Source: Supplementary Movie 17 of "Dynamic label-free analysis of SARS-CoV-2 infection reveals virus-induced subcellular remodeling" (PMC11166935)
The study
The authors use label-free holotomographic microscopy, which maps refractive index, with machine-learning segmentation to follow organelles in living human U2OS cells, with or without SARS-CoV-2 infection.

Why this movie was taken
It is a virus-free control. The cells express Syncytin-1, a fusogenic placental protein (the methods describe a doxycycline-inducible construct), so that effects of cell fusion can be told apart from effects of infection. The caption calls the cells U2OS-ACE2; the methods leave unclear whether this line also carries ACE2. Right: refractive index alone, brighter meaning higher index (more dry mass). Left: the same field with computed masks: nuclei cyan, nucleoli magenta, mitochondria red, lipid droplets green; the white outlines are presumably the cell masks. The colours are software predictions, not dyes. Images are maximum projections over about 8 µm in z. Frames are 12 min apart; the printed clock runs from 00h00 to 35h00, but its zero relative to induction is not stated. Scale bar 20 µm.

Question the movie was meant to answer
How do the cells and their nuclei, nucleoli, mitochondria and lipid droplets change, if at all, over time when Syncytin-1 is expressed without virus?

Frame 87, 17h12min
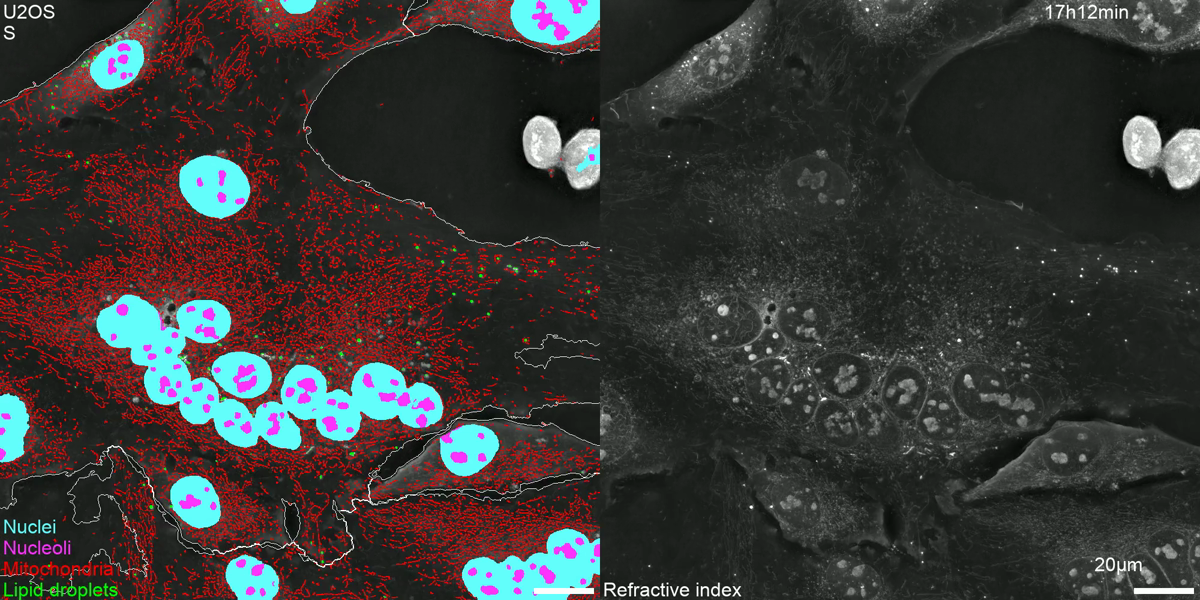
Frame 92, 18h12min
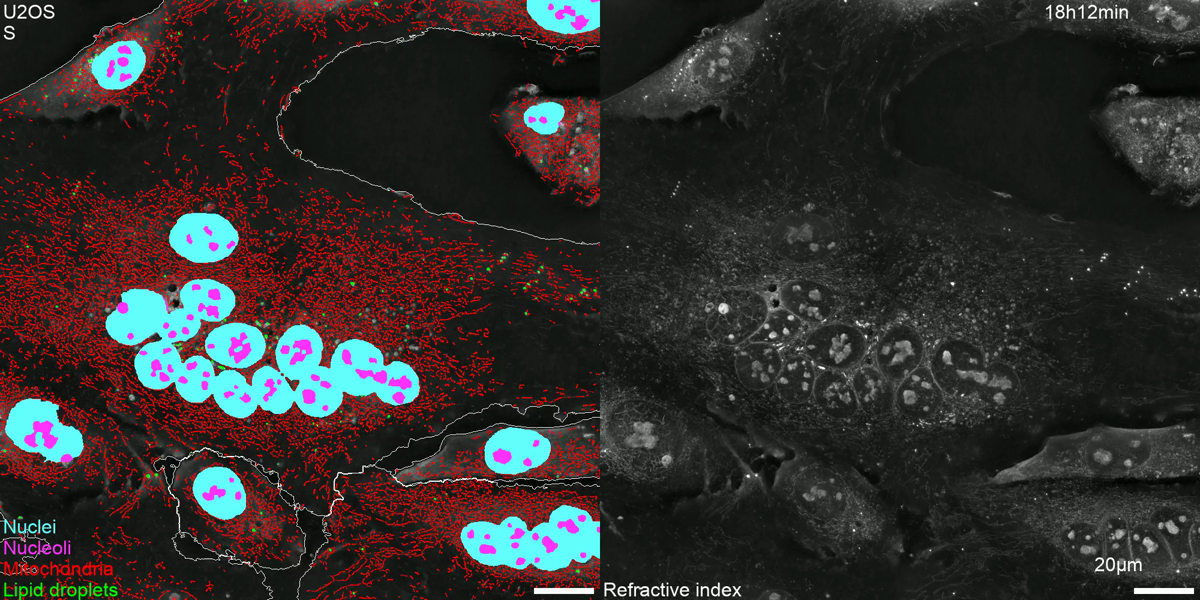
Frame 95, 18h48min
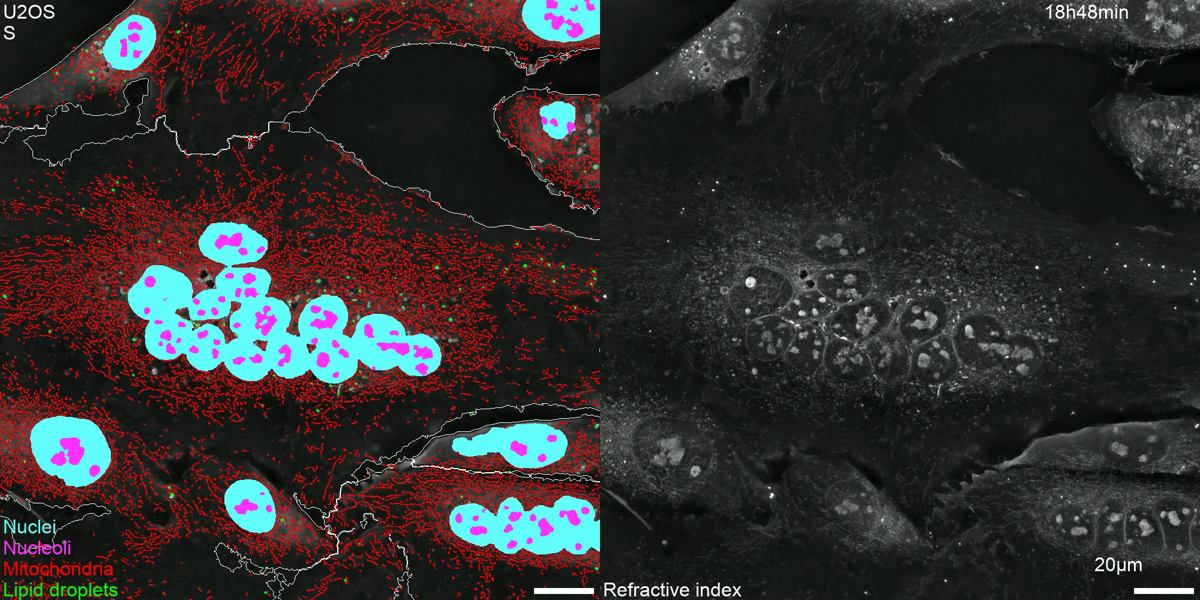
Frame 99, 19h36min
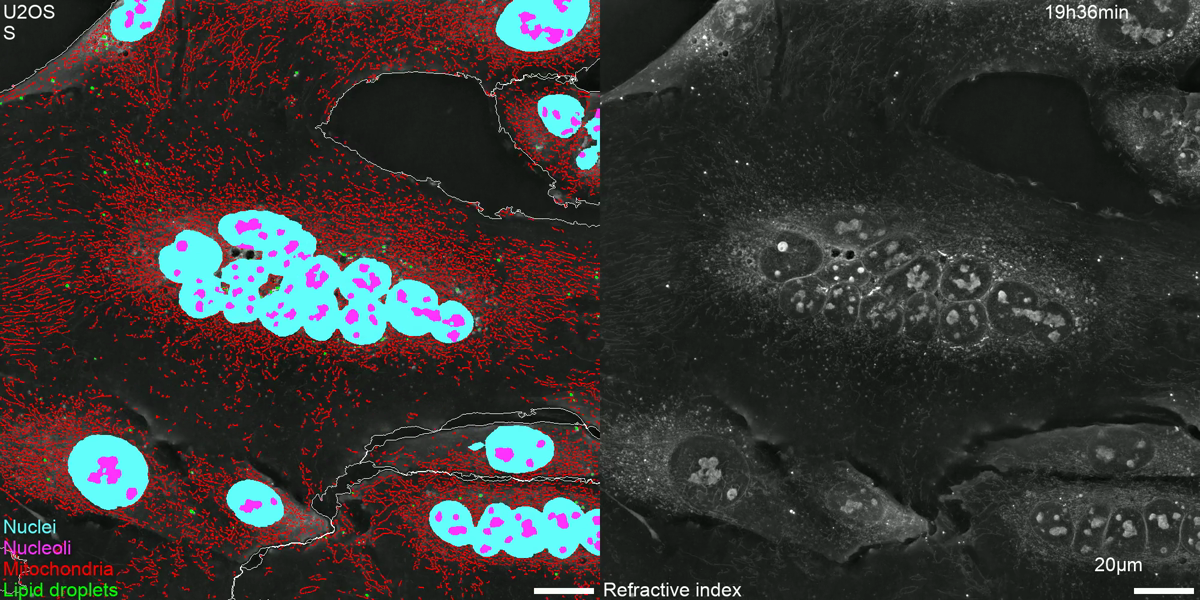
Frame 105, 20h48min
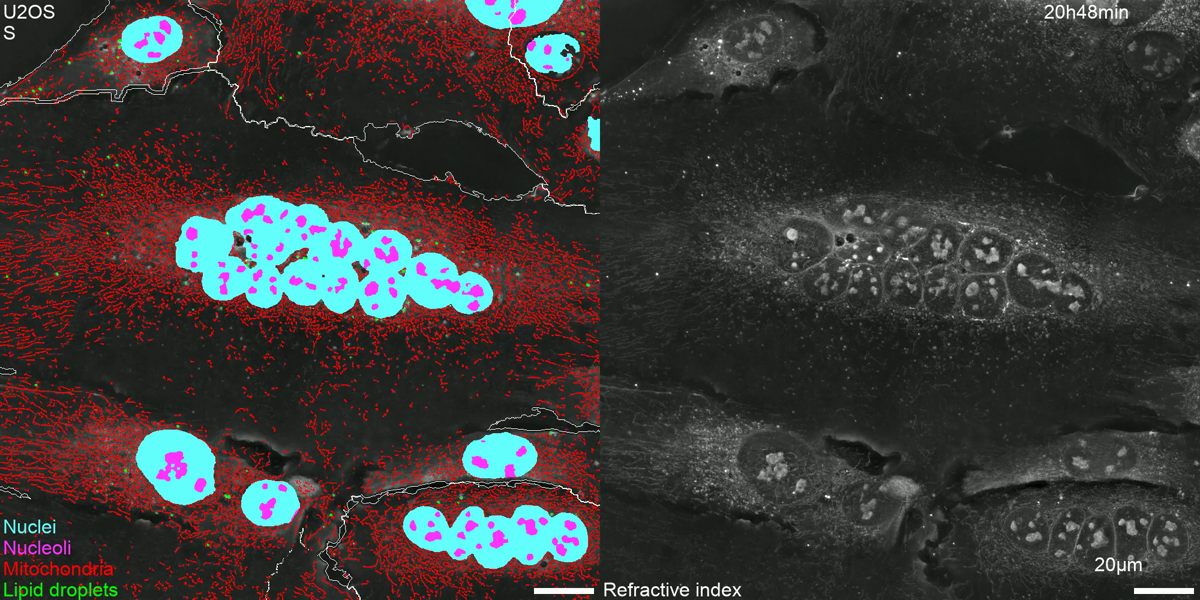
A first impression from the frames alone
A nucleolar bar runs across what is counted as two nuclei: bilobed nucleus, nuclear bridge or true nuclear merging. Seen: the nucleolar mask at this end is already elongated at about 16h-17h. By 28h-32h it is an almost continuous bar roughly 20 µm long by eye, longer than the nucleoli of other nuclei, and refractive index shows an elongated, curved dense body there within what can look like one long rim. No other part of the pack shows this. Inference: this may be one dumbbell nucleus, two nuclei joined by a bridge after incomplete separation, or fused envelopes. It weakens the notes' count of thirteen and the statement that no nuclei merged. It seems present near arrival, so it may predate fusion rather than result from it.

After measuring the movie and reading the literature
Apparent nuclear pair is probably one two-lobed nucleus
In one fused cell, what software paints as two nuclei is probably a single dumbbell-shaped nucleus with one long nucleolar body running through its waist, and the part of it visible before its cell joined already looked the same.

At the right end of the nuclear pack in this virus-free syncytium, the software paints two nuclei with a nucleolar stripe across both. The first reader asked whether this is one lobed nucleus, a bridge, or merged nuclei. This report concerns that one object. It lacks the decisive tests: z-slices, a lamin or DNA stain, and photobleaching.

The stripe is real. In the refractive-index panel a beaded nucleolar body about 20 µm long runs from a larger left lobe into a smaller right lobe. It does not grow: about 20 µm at frames 80-86 and again at frames 131-150. The mask simply becomes more continuous late on. Stricter thresholds often break the bar at a pinch near the waist, which counts against a uniform rod.

The lobes probably share one interior. Their outline turns inward at two cusps 8-11 µm apart. A search for a rim across the waist scored below the weakest real nuclear contact in 13 of 13 frames (medians 8.4 and 43.6; plain nucleoplasm 10.5). A stricter, length-matched version could be run in only 4 frames because the nucleolus fills the waist; all 10 windows scored 4.8-11.8, against a median of 43.5 over 132 windows at real contacts. Since the movie is a maximum projection, a wall at any depth should add brightness, but a tilted or hidden wall is not excluded. The layout also stays fixed for 20 hours while the pack turns and is squeezed.

The shape probably predates entry. At frames 66-70 a gap still separates the right-hand cell, and its left lobe already holds the nucleolus that tapers into the start of the bar. The outline disappears at frames 71-73. The right lobe comes into view only at frames 74-77, so the complete dumbbell was not seen before fusion. No stage of two nuclei merging is seen.

None of five other movies shows a comparable nucleus, though one was sampled thinly. Packed nuclei in the other two Syncytin-1 movies keep visible walls by eye. An unfused control contains one milder notched nucleus with a 15 µm nucleolus.

The likeliest account is ordinary: a single enlarged bilobed nucleus carried into the syncytium. An incomplete separation at an earlier mitosis is a guess. Lobed cancer-cell nuclei accompanied by mitotic defects are known. The paper's passages and Figures 1, 3, 4 and 6 do not report this nucleus. The practical consequence is small: the pack probably holds one nucleus fewer, and this object is not evidence that Syncytin-1 fuses nuclei.

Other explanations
1. Two separate touching nuclei with nucleoli meeting in projection (about 15%). For: the bar pinches and splits at strict thresholds near the waist, the lobes differ in size, the waist is wide, and most of it is hidden by the nucleolus in 9 of 13 frames. Against: no ridge where testable, no crossing rims forming a lens, and the left part of the bar passes the cusp line in several frames.
2. Envelope fusion after entry into this syncytium (about 2-3%). Against: open waist and bar at first full view, within about an hour of the outline disappearing, no stepwise merging seen, left part already in place. The second lobe's absence from view before frame 74 keeps it from being excluded.
3. Nuclear fusion in an earlier off-frame syncytium or binucleate cell (about 4%). Cannot be excluded. Against: in Movies 17-19 packed nuclei keep visible walls by eye for many hours (not counted).
4. Mask artefact: explains most of the apparent lengthening, not the RI bar.

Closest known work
Nearest opened: PMC5870926 (passages). KPNA7 loss gives lobulated and elongated nuclei with mitotic defects in cancer cells. Same: lobed interphase nuclei. Differs: knock-down, no syncytium; authors say order and cause are unresolved. Left as new: only one live example of such a nucleus, with a nucleolus through its waist, sitting in a Syncytin-1 syncytium.
PMC8530504 (opened, keyword search without match): spike syncytia make micronuclei; no hit for nuclear fusion, bridges or lobes.
Not opened, abstracts only: PMC8220125 and PMC8043463 (cell hybrids after spike fusion; leads on nuclear merging); PMC2851613 (buds and micronuclei from chromatin bridges, HeLa); PMC7602810 (binucleate-cell assay review); PMC6879204 (human nucleoli coalesce like droplets); PMC6221100 (syncytin-1 in osteoclast fusion time-lapse).
Seven searches found no paper on a nucleolus spanning two lobes in a syncytium; that is a limited search.

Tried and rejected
Flood-fill bottleneck between lobes: uninformative; rims leak even to the outside, and in frames 131, 142 and 166 the lobe-lobe value was at or above the lobe-outside or lobe-neighbour one at one or both smoothings. Straight profile at 75% of the waist: high in frames 121 and 131 (46, 42), where it probably strikes the nucleolus, and 12 in frames 80, 116, 150. Replaced by the masked ridge search, whose waist paths were shorter than its controls, and then by length-matched windows, testable in 4 of 13 frames only. In frame 88 the waist ridge reached 21.9, with nucleoplasm 26.3 in the same frame.
Late growth of the bar: rejected. Other long nucleolar masks flagged in Movies 1, 2 and 18 and viewed: elongated nucleoli in single nuclei, edge or legend-text artefacts. Lobulated nuclear group in Movie 18, bottom right: internal walls visible, so not counted as a repeat.

